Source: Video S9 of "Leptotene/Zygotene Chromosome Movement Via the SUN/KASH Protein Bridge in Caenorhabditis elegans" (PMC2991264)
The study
The authors film GFP-tagged SUN-1, an inner nuclear envelope protein, in germline nuclei of living adult C. elegans hermaphrodites during early meiotic prophase (leptotene/zygotene), and compare its aggregates between wild type and meiotic mutants. The aggregates are taken to mark where chromosome ends attach to the nuclear envelope.

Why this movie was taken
It shows worms mutant for htp-1(gk174), which lack a lateral element protein of the synaptonemal complex that also licenses synapsis, and depleted by RNAi of SYP-1, a central region protein of that complex. Nuclei are from the distal part of the gonad zone containing SUN-1 aggregates. Three insets side by side show three enlarged, independent nuclei. Greyscale signal is SUN-1::GFP; chromatin is not shown. Frames are maximum projections of optical sections 1 µm apart. Stacks were acquired every 5 s for 15 min; the file has 90 frames, so its exact frame interval and span are uncertain. Scale bar 2 µm.

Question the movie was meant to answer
How do SUN-1 aggregates behave over time in these nuclei when SYP-1 is depleted in the htp-1 mutant?

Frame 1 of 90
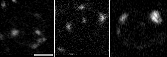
Chromosome ends in these early prophase germ nuclei appear to be gathered under a few SUN-1 aggregates. SUN-1 spans the inner nuclear membrane, and in worms it pairs with the outer-membrane KASH protein ZYG-12, which recruits dynein. Microtubule motors can thereby pull on chromosome ends from outside the nucleus. In wild type, attached ends travel along the envelope, and their aggregates meet, merge and separate, which is thought to help homologs find each other before the synaptonemal complex locks partners together.

Here that locking step is disabled. Without HTP-1, synapsis is poorly licensed and can join the wrong partners; depleting SYP-1 should remove the complex's central region. The experiment therefore asks how attachments behave when synapsis, correct or not, cannot hold chromosomes.

At the start, SUN-1 is already concentrated in all three nuclei, so aggregation does not require HTP-1 or normal SYP-1 levels. The left nucleus has compact foci plus an elongated patch along its edge, and the middle one several separate foci. The right nucleus has one dominant aggregate, a smaller one across from it and a faint envelope arc. The large aggregate is uneven inside, so it probably combines several attachments. One frame cannot show whether any of them are moving.

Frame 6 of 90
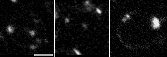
Attached chromosome ends are being moved actively, and each aggregate follows its own course. In the middle nucleus the left focus and the faint central one shift in opposite directions, so drift of the whole nucleus cannot explain it. The focus at that nucleus's right side seems to jump over 1 µm between two consecutive frames while its neighbours barely move, then slows, which suggests a bout of motor pulling. A bright streak also appears at the lower edge, but it may belong to another nucleus or have come from outside the imaged depth.

In the left nucleus, one focus crowds against the elongated patch, then stands apart from it, while the patch dims and breaks up. The right nucleus's dominant aggregate goes from lobed to compact, to elongated and back, sliding along the envelope without splitting. That supports a cluster of several attachments, probably tugged in different directions yet still held together. Motility therefore persists despite the htp-1 mutation and SYP-1 depletion.

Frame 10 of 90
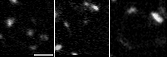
Attached chromosome ends keep meeting and parting without the synaptonemal complex's normal support. In the middle nucleus, the bright focus first moves away from its fainter neighbour, to nearly 2 µm, then rapidly approaches it and stretches toward it until their signals touch. This suggests capture or merging, but projection could also overlap foci lying at different depths.

In the left nucleus, the loosened foci of the former patch stay apart, as two groups. The continuous band that flashes up at frame 7 is not an event, because that panel repeats frame 1 exactly there. Leaving that frame out, the bright left focus travels about 0.8 µm along the envelope while the central one moves much less, again pointing to individual pulling.

The right nucleus's large aggregate spreads into a patch with internal texture, then narrows into a bar. Substructure supports several attachments held together, perhaps pulled into line; a flat patch turning edge-on could look similar. Its smaller partner shifts the same way, so part of this motion may be movement of the whole nucleus.

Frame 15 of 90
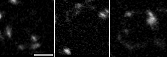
Attached chromosome ends are still associating and separating, but the aggregates now look less permanent. In the middle nucleus, the contact reported earlier breaks by the next frame. The pair widens to about 1.7 µm and closes in again, then the bright focus appears about 1 µm away beside faint signal at the nuclear edge, so that contact was probably a brief touch or overlap rather than a stable merger. Below this nucleus, well outside its faint envelope, another focus slides toward the bright streak and only one signal remains. That is consistent with fusion, probably in a neighbouring nucleus.

In the left nucleus, the central focus drifts and then apparently jumps about 1 µm toward the lower foci, which regroup there.

The right nucleus's large aggregate opens into a thin bar and a diffuse, grainy patch, then partly closes up again. This strengthens the idea of several attachments that can shift relative to one another, probably under opposing pulls and residual cohesion, though tilting could exaggerate the opening.

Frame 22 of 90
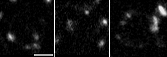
The right nucleus's large aggregate now shows directly that it is composite and still held together. It opens into two foci about 1 µm apart, which become bridged by signal, part again to about 1.25 µm, collapse into one compact body, then form a hinged pair before lining up as a bar. Repeated separation and return fits several chromosome-end attachments pulled apart by motors but restrained by some link that probably does not need normal synapsis; overlap or tilt could mimic part of this. The very bright streak that appears suddenly lies beyond the faint envelope outline, so it probably belongs to a neighbouring nucleus.

In the middle nucleus, the upper focus travels over 1 µm toward the focus at the right side, then backs away slightly without joining it. The signal below this nucleus leaves view. Another focus appears low on the right, apparently beyond the faint envelope, so it may also belong to a neighbour.

The left nucleus's lower trio only rearranges locally, remaining clustered.

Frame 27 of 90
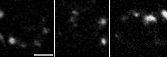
The right nucleus now gives the clearest example of a linked cluster being pulled apart and recovering. Its large aggregate splits into a bright focus and a fainter one over 1 µm apart, is bridged again by the next frame, then closes into one compact body and spreads along the envelope. Repeated recoil strengthens the case for residual links that do not need normal synapsis, though chance re-encounter or overlap remains possible. The aggregate and its smaller partner also move toward each other, roughly halving their separation, which whole-nucleus rotation alone cannot readily explain.

In the middle nucleus, the upper focus reverses course, travels over 1 µm away from the focus at the right side and dims beside the grainy patch, while the two right-hand foci barely move. This fits independent, reversible pulling.

The left nucleus's lower trio loosens as one member moves about 1 µm away, so that grouping was temporary. The brighter left focus makes an excursion, then returns toward the lower group.

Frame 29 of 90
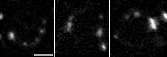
The right nucleus's large cluster now moves away from its smaller partner, partly reversing their recent approach. The partner stays nearly still while the cluster slides about 0.7 µm along the envelope, so mainly the cluster is being moved. On the way it gathers into a round, textured patch, then becomes a bar over 1 µm long lying along the nuclear rim. Motors may be stretching linked attachments, but a flat patch swinging edge-on at the rim explains this bar at least as well.

In the middle nucleus, signal on both sides shifts the same way, suggesting some whole-nucleus movement. The upper right-hand focus still gains on the lower one, narrowing their gap from about 2.1 to 1.5 µm, so individual pulling continues. The opposite foci become one elongated patch, probably by association or overlap.

In the left nucleus, the bright focus draws out along the envelope but never reaches its faint neighbour; it rounds up farther away, widening the gap from about 1.2 to 1.7 µm. This looks like one attachment being pulled along the rim, not a contact made and lost.

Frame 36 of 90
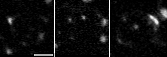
Motors are moving attachments in bouts, and few contacts outlast them. In the left nucleus, the bright focus makes a brief excursion of about 0.8 µm toward the lower foci, nearly touching them, and returns by the next frame. After a pause it runs almost 2 µm along the envelope in two steps the other way, while the dim foci opposite barely move. That fits separate pulls on one attachment.

In the middle nucleus, the two right-hand foci close to about 0.8 µm, then part to about 1.9 µm without joining; the lower one may lie just outside this nucleus. The elongated patch opposite resolves into foci about 1.5 µm apart, so that association was temporary.

The right nucleus's large cluster rounds up, shows a compact focus beside a diffuse patch, regathers, and becomes a curved bar tracing the rim. It again stays together, but the curvature favours a flat patch seen edge-on over the stretched-attachment reading of such bars. Its smaller partner apparently leaves the rim and crosses the nuclear face by over 1 µm while a faint neighbour stays put, arguing against whole-nucleus rotation.

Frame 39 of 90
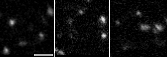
The right nucleus's large cluster divides again while the other two nuclei are relatively quiet. Its bright rim bar broadens into a dimmer, grainy patch, as expected if a flat sheet of SUN-1 turns from edge-on toward face-on, which further supports the flat-patch reading. A faint patch beside the bar brightens, stays joined to the main body, then stands apart with a dark gap, centres about 1.4 µm apart. Motors have probably pulled one group of attachments away from the rest, but tilt may exaggerate the split, and whether it recoils as before is not yet visible.

In the last step, the smaller partner jumps about 1 µm back toward the rim, while its faint neighbour shifts a different way. These diverging paths favour individual pulling over simple drift.

In the left nucleus, the bright focus mostly stays put after its earlier run, fitting movement in bouts. In the middle nucleus, the right-hand foci remain about 1.8 µm apart, while the upper focus drifts about 0.6 µm.

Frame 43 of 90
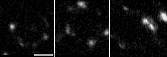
The right nucleus's divided cluster recoils, answering the question left open last time. Its two groups close from about 1.4 to 1.1 µm, then gather into one compact body brighter than either, leaving a faint SUN-1 crescent along the envelope. That body spreads into a lumpy patch, then becomes a bar with two lobes about 0.8 µm apart. The summed brightness suggests true regathering, and repeated return favours linked attachments that do not need normal synapsis, although tilting could contribute to the shape changes.

In the middle nucleus, the upper right-hand focus runs along the envelope past its lower neighbour, coming within about 0.9 µm and covering over 2.5 µm in three slowing steps while the neighbour barely moves. The runner keeps to the faint rim, whereas the neighbour lies outside it. The neighbour may therefore sit in an adjacent nucleus, and passing it without joining says little about capture. The run itself fits a motor-driven bout on one attachment.

The left nucleus's bright focus makes only a short excursion and returns.

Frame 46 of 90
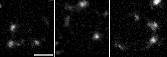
The right nucleus's cluster has just undergone its widest split so far, and its link looks stretched rather than broken. One lobe jumps about 1.5 µm along the envelope in a single frame, leaving the groups about 2.3 µm apart, while the other barely moves. A small SUN-1 focus lies between them, so the cluster probably contains at least three attachment groups. The main groups then close to about 1.6 µm, mostly because the trailing body follows and broadens into a lobed patch that probably takes in the small focus. This partial recoil fits an elastic link, but full reunion is not yet visible.

A small focus from the opposite rim rushes about 1.7 µm toward the trailing body, then falls back relative to it, while the faint arc elsewhere stays put: a pull without capture.

In the left nucleus, the right-hand focus stays fairly steady, then shifts about 1 µm while the bright one hardly moves. In the middle nucleus, the lower right-hand focus becomes compact and drifts by a similar distance.

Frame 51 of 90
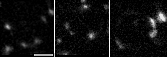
The right nucleus's split cluster is still recoiling, but haltingly. Its two groups stay about 1.6 µm apart, re-open to about 2 µm, then close to about 1.3 µm until their signals touch end to end. Meanwhile the lobed upper group becomes compact, then draws out into a bar over 1 µm long pointing at the other group. Alignment along the line of separation fits tension on a persisting link and partly revives the stretching idea, though an edge-on patch could look similar. Contact is not yet full reunion.

The very bright streak lunges almost 2 µm in one step and stops beside the cluster, keeping a gap. It probably belongs to a neighbouring nucleus, moved by that nucleus's own motors. The small partner fades on the nuclear face, dispersing or changing depth.

In the middle nucleus, the top aggregate disperses, resolves into foci about 1 µm apart, then draws together again, so other aggregates are composite too. The left nucleus's bright focus shifts only about 0.6 µm.

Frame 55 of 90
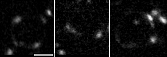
The right nucleus's cluster regathers only briefly before it is pulled apart again. Its two groups join into one continuous rod almost 2 µm long, then part while still faintly bridged, and end about 2.3 µm apart, as wide as the earlier maximum. The upper group keeps a faint tail pointing at the departing one, which fits a stretched link, but the gap is now dark, so the link could be intact, too thin to see, or broken.

In the same step as the widening, the very bright streak beside this cluster resolves into two foci about 1.1 µm apart, so that aggregate, probably in a neighbouring nucleus, is also composite. A faint focus rounds up at the opposite rim; in the next frame it is gone and one lies about 1.4 µm away on the nuclear face, so it has probably run toward the cluster.

In the middle nucleus, the top aggregate runs over 1 µm toward the left-hand patch and disappears as that patch broadens and then elongates: possible association, or a change in depth. The left nucleus's bright focus holds, then jumps about 1 µm, another bout of pulling.

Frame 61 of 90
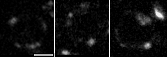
The right nucleus's cluster is now pulled farther apart than at any earlier point and does not regather, which weakens the idea of a link that reliably recoils. The upper group moves about 0.9 µm along the envelope, opening the gap to roughly 3.2 µm. It returns partway to about 2.5 µm, until the lower group runs over 1 µm the other way in one step and restores the gap. The faint arc opposite barely moves, so motors are probably acting on each group separately. A faint focus on the nuclear face loosely keeps company with the upper group. That group then abruptly spreads into a dim, grainy patch, and the gap narrows to about 2.6 µm: loosened attachments, or a flat sheet turning face-on. The neighbouring bright pair does the opposite, fusing into one body and later bending into a curved bar.

In the left nucleus, the bright focus jumps over 1 µm toward the lower foci, pauses, then returns without joining them. The middle nucleus's elongated patch resolves into two foci, and a diffuse patch reappears at its top, making the suspected association there either brief or only apparent.

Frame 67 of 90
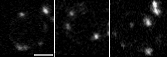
The right nucleus's two groups stay about 3 µm apart throughout, so they no longer recoil as after earlier splits; any link is slack or lost. The upper group's grainy patch gathers over several frames into a compact, brighter body. The faint focus that already accompanied it drifts off to about 1.8 µm away on the nuclear face. It was there before the patch spread, so it need not have been shed from the group. The lower group now sits up to about 1 µm beyond the round outline traced by the faint envelope, so motors may be drawing the envelope out there. The neighbouring bright aggregate splits into two foci, then rejoins as a rod.

In the left nucleus, the bright focus travels about 1.3 µm along the envelope, mostly in one step. Its lower patch resolves into three foci, and two of these then regroup.

In the middle nucleus, the right-hand focus jumps about 0.7 µm and then stays close by. Another focus comes within about 1 µm and leaves again, but it lies outside the envelope, probably in a neighbouring nucleus. The left-hand pair closes to about 0.6 µm, then parts to 1.4 µm.

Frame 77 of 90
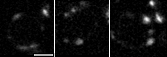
The right nucleus's two SUN-1 groups draw together again, from about 3.1 to 1.4 µm, with both moving inward by nearly 1 µm; the lower one returns to the round envelope outline. The gap then reopens to about 2.3 µm, mostly because the upper group runs back. A faint SUN-1 strand spans it along the envelope, ending as a small focus between the groups. This fits a slack but persistent link, or minor attachments trailing between independently pulled groups. The neighbouring bright aggregate splits about 1.8 µm apart; one part approaches the cluster without joining, as expected if it belongs to another nucleus.

In the middle nucleus, the bright focus covers about 1 µm early while the left pair barely moves, then continues along the envelope. The pair later shifts in the same rotational sense, so some whole-nucleus movement may contribute.

In the left nucleus, the small lower focus moves toward the lower patch, and they form one band. The upper-left focus slides and spreads along the envelope.

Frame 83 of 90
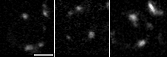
The right nucleus's two SUN-1 groups are pulled apart again, and one after the other, which fits motors acting on each separately. The lower group first slides about 0.9 µm along the envelope; once it nearly stops, the upper one travels over 1 µm, widening the gap to about 2.9 µm. The upper bar becomes a dim, tailed patch as it moves onto the nuclear face, fitting a flat sheet turning face-on. The small focus formerly between the groups stays at the rim, off the line joining them, weakening my suggestion that it belonged to a link. The neighbouring bright pair fuses into a bar.

In the middle nucleus, the bright focus holds, then accelerates over about 1.6 µm. The upper foci, which part and draw together again, scarcely follow, so whole-nucleus rotation cannot explain this run.

In the left nucleus, the lower band divides, regroups and again shows a separate focus, while the upper-left focus becomes compact and shifts inward.

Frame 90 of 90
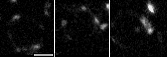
The right nucleus's two SUN-1 groups come back together after nearly 3 µm of separation, strengthening the case for a slack link that survives without normal synapsis, though independent pulling could also reunite them. Their gap closes progressively from about 2.9 to 1.2 µm. The upper group first moves over 1 µm back toward the rim, then the lower one travels about 1.6 µm along the envelope, and they end as one uneven bar. The small rim focus appears to join the upper group's tail, so it may belong to the cluster after all. The neighbouring bright aggregate approaches but keeps a gap.

In the middle nucleus, right- and left-hand foci both move upward while the top one ends near its start, against simple drift or rotation. A focus arriving from outside the faint envelope comes within about 0.8 µm of the right-hand one, with a dimmer gap between them, and they end about 1 µm apart. It probably lies in a neighbouring nucleus, so this is not evidence of a contact between attachments.

The left nucleus's bright focus shifts about 1 µm, and its lower band divides again. Motility thus persists to the end.

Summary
In these early prophase germ nuclei, SUN-1 gathers where chromosome ends are thought to attach to the envelope; its partner ZYG-12 is known to link such sites to dynein outside the nucleus. One frame is about 10 s if the file spans the full 15 min, or 5 s if it shows only half; the left panel repeats frame 1 at frame 7.

SUN-1 is already aggregated at frame 1. Aggregates then move singly and in bouts. In the left nucleus, one focus makes a short excursion and then runs almost 2 µm (frames 31–36). In the middle nucleus, one runs over 2.5 µm along the envelope (frames 40–43), past a focus that probably belongs to a neighbouring nucleus.

The right nucleus's cluster repeatedly opens and regathers (frames 15–43), splits to over 3 µm (frames 57–67), partly closes by frame 72, reopens by 83, and nears again as an uneven bar at 90. Movement persists throughout, and most contacts in the other two nuclei are brief.

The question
With SYP-1 depleted in htp-1 mutants, SUN-1 still forms aggregates that move, meet, split and regroup throughout. Frames 1–6 show aggregation and early movement; frames 18, 23, 41, 44 and 90 show splitting and reunion; frames 36 and 43 show independent runs. No nucleus settles into a stable arrangement.

Companion movies give a rough comparison. The SUN-1 pattern reshuffles here about as fast as, or slightly faster than, with wild-type SUN-1::GFP in a sun-1 deletion background (Video S2), and much faster per frame than in htp-1 alone (S5) or syp-2 (S6). After five frames, those two keep more of their pattern than these nuclei keep after two, even when compared relative to panel size. The proximal zone (S10) behaves alike. This suggests that removing SYP-1 lets movement continue in htp-1 mutants, perhaps by removing premature or wrong synapsis. It rests on three nuclei per movie with uncertain frame intervals. Projection and unlabelled chromatin limit what counts as true fusion, and RNAi efficiency is not shown.

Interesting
1. The right nucleus's groups part by up to about 3.4 µm and come back together (frames 43–90). A slack link independent of normal synapsis might persist. Confidence is low to moderate, because worm chromosome ends normally join and leave clusters within minutes (PMC6823321), so independent pulling could also reunite them. Labelling pairing centers and chromatin in 3D would show which ends return, and laser cutting between groups would test for a link.

2. Aggregates alternate between bright bars and dim, grainy patches (frames 36, 61, 83). SUN-1 may form flat sheets seen edge-on or face-on, or attachments may loosen. That the shape changes is clear, but the cause is uncertain. Fast volumetric or super-resolution imaging, with total SUN-1 measured, would separate these.

3. Foci pause, then jump 1–1.7 µm in one frame while neighbours barely move (frames 3, 36, 44, 57). At 5–10 s per frame this is roughly 100–340 nm/s, within the 400 nm/s maximum reported for worm chromosome ends (PMC6823321). One group also sits up to 1 µm beyond the round envelope outline (frames 63–68), perhaps drawing the envelope out. Motors may engage attachments individually and intermittently. I am fairly confident of uneven motion, less so of its cause. Faster 3D tracking with labelled ZYG-12 and dynein, plus dynein or microtubule disruption, would test this.

